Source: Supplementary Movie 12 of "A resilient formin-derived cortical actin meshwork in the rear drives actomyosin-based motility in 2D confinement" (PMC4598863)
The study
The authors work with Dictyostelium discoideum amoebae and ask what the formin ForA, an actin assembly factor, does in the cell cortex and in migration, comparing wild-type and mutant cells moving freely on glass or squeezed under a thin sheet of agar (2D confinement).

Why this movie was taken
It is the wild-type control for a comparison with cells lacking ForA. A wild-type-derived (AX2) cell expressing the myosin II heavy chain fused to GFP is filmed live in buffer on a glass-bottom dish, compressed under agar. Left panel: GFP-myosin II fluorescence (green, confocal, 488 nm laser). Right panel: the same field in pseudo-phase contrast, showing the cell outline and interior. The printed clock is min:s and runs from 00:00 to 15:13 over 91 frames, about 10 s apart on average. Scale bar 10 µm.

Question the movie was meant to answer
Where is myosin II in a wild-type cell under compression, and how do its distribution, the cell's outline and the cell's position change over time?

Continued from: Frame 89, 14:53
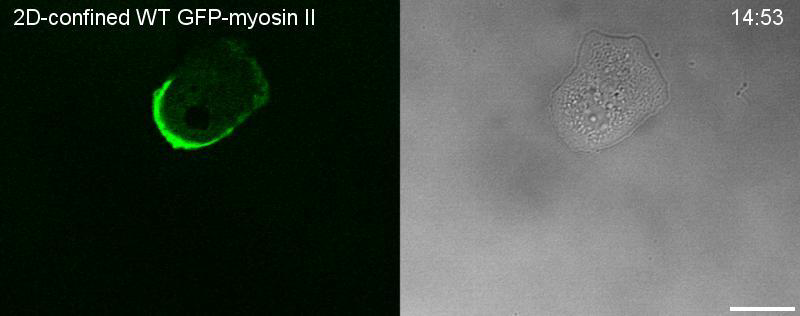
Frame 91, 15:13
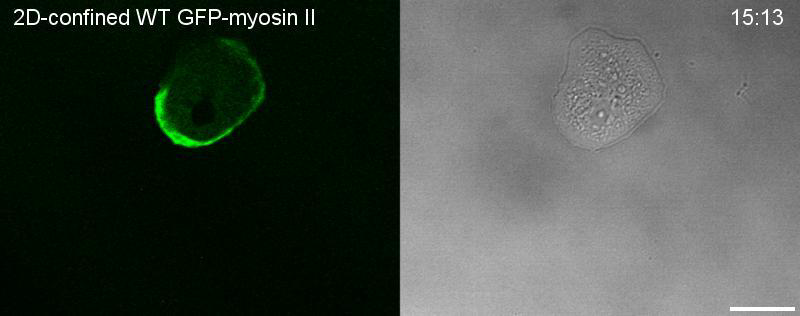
The cell completes the myosin coat on its former leading face and turns further toward its bare side. By 15:03 the patchy GFP-myosin II arc joins the flank's line, and by 15:13 they form one smooth, continuous rim as that face's corner rounds off and draws back about 0.5 µm. This again suggests filaments filling gaps locally, then tensing the cortex.

The only cortex still without a rim lies between this arc and the thick rear band. There the lobe widens by about 1.5–2 µm and fills its notch, while its tip gains only about 0.5 µm. The band's end recedes roughly 1 µm, perhaps through filament loss or contraction, leaving more cortex free to spread. The small bump outside the band merges into it by 15:03, fitting a healed bleb or a flattened fold.

Throughout this movie, myosin II marked the rear and sides and stayed off advancing fronts, yet was repeatedly rebuilt around the perimeter as the cell turned. A comparison with ForA-lacking cells is needed to show what ForA contributes.

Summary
This confined wild-type amoeba moves by combining a myosin II-lined contractile rear and flanks with a rimless, spreading front. It compacts its rear as the front advances, which probably helps push cytoplasm forward. Gradual spreading favours actin-driven protrusion, though actin was not labelled and brief blebs could be missed.

The cell started polarised (00:00), repaired a bulging flank (01:00–01:31), and resolved split fronts by converting stalled lobes into myosin-lined flank (02:11–02:52, 04:03–05:45, 08:47–09:18). At 04:54–05:04 it came almost to a stop, and at 05:24–05:45 myosin II sat at opposite ends and the cell rounded up. By 06:35 a bare bulge beside the old rear had become the front, about 140° from the earlier heading. Further turns followed at 09:38–10:59, when the cell became almost circular, and at 11:20–12:41 and 14:12–15:13, each with new rim forming on the stalled face. Net displacement was about 20 µm along a winding path of about 40 µm. Local filament assembly from a shared cytosolic pool best explains this remodelling, but turnover was not measured.

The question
The movie answers the question clearly for this one cell. Myosin II forms a continuous cortical crescent or U along the rear and one or both flanks, and is absent from the advancing edge (00:00, 03:33, 07:57). The crescent relocates around the perimeter as the cell turns: at 07:57 it faces about 120° away from where it faced at 03:33, and it has moved again by 11:50 and 15:13. Myosin-lined cortex is mostly smooth and draws inward, while bare cortex bulges, splits and spreads, so the outline varies between elongated and rounded. The cell travels at about 3–4 µm/min when well polarised, but nearly stops at about 05:00 and slows to about 1 µm/min during the turn at 10:09–10:39 and again at the end. What ForA contributes cannot be answered without the mutant.

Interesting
First, myosin II usually appeared after a lobe stalled and before most of its retraction (01:51–02:52, 09:38–10:09, 14:12–14:53). One tip did not follow this order: it drew back about 1 µm while still bare (04:44–05:14), with myosin only along its side. Myosin may consolidate stalled cortex rather than stop protrusion. I am fairly confident that it follows stalling, less so that it precedes retraction, and not of the cause. Faster imaging with an actin marker and local myosin inhibition would test this.

Second, new rims often formed apart from the existing band (04:03, 08:07, 14:32). Cytosolic GFP rose by about 40% as the old rear dissolved (04:54–06:05) and returned to its earlier level as the new U formed (by 07:16), while projected area stayed nearly constant. This suggests local assembly from a shared pool; confidence is moderate, because local thickness was not measured. FRAP or photoconversion, and heavy-chain phosphorylation mutants, would test it.

Third, the large GFP-excluding organelle, probably the nucleus, lies about 2–4 µm rearward of the cell's centre while the cell is polarised, sits near the centre during the polarity change (05:45–06:15), and returns to the new rear afterwards. Contraction may position it, or the front may simply reorganise around it. Confidence is low. A nuclear marker, tracked in normal and myosin-deficient cells, could tell.

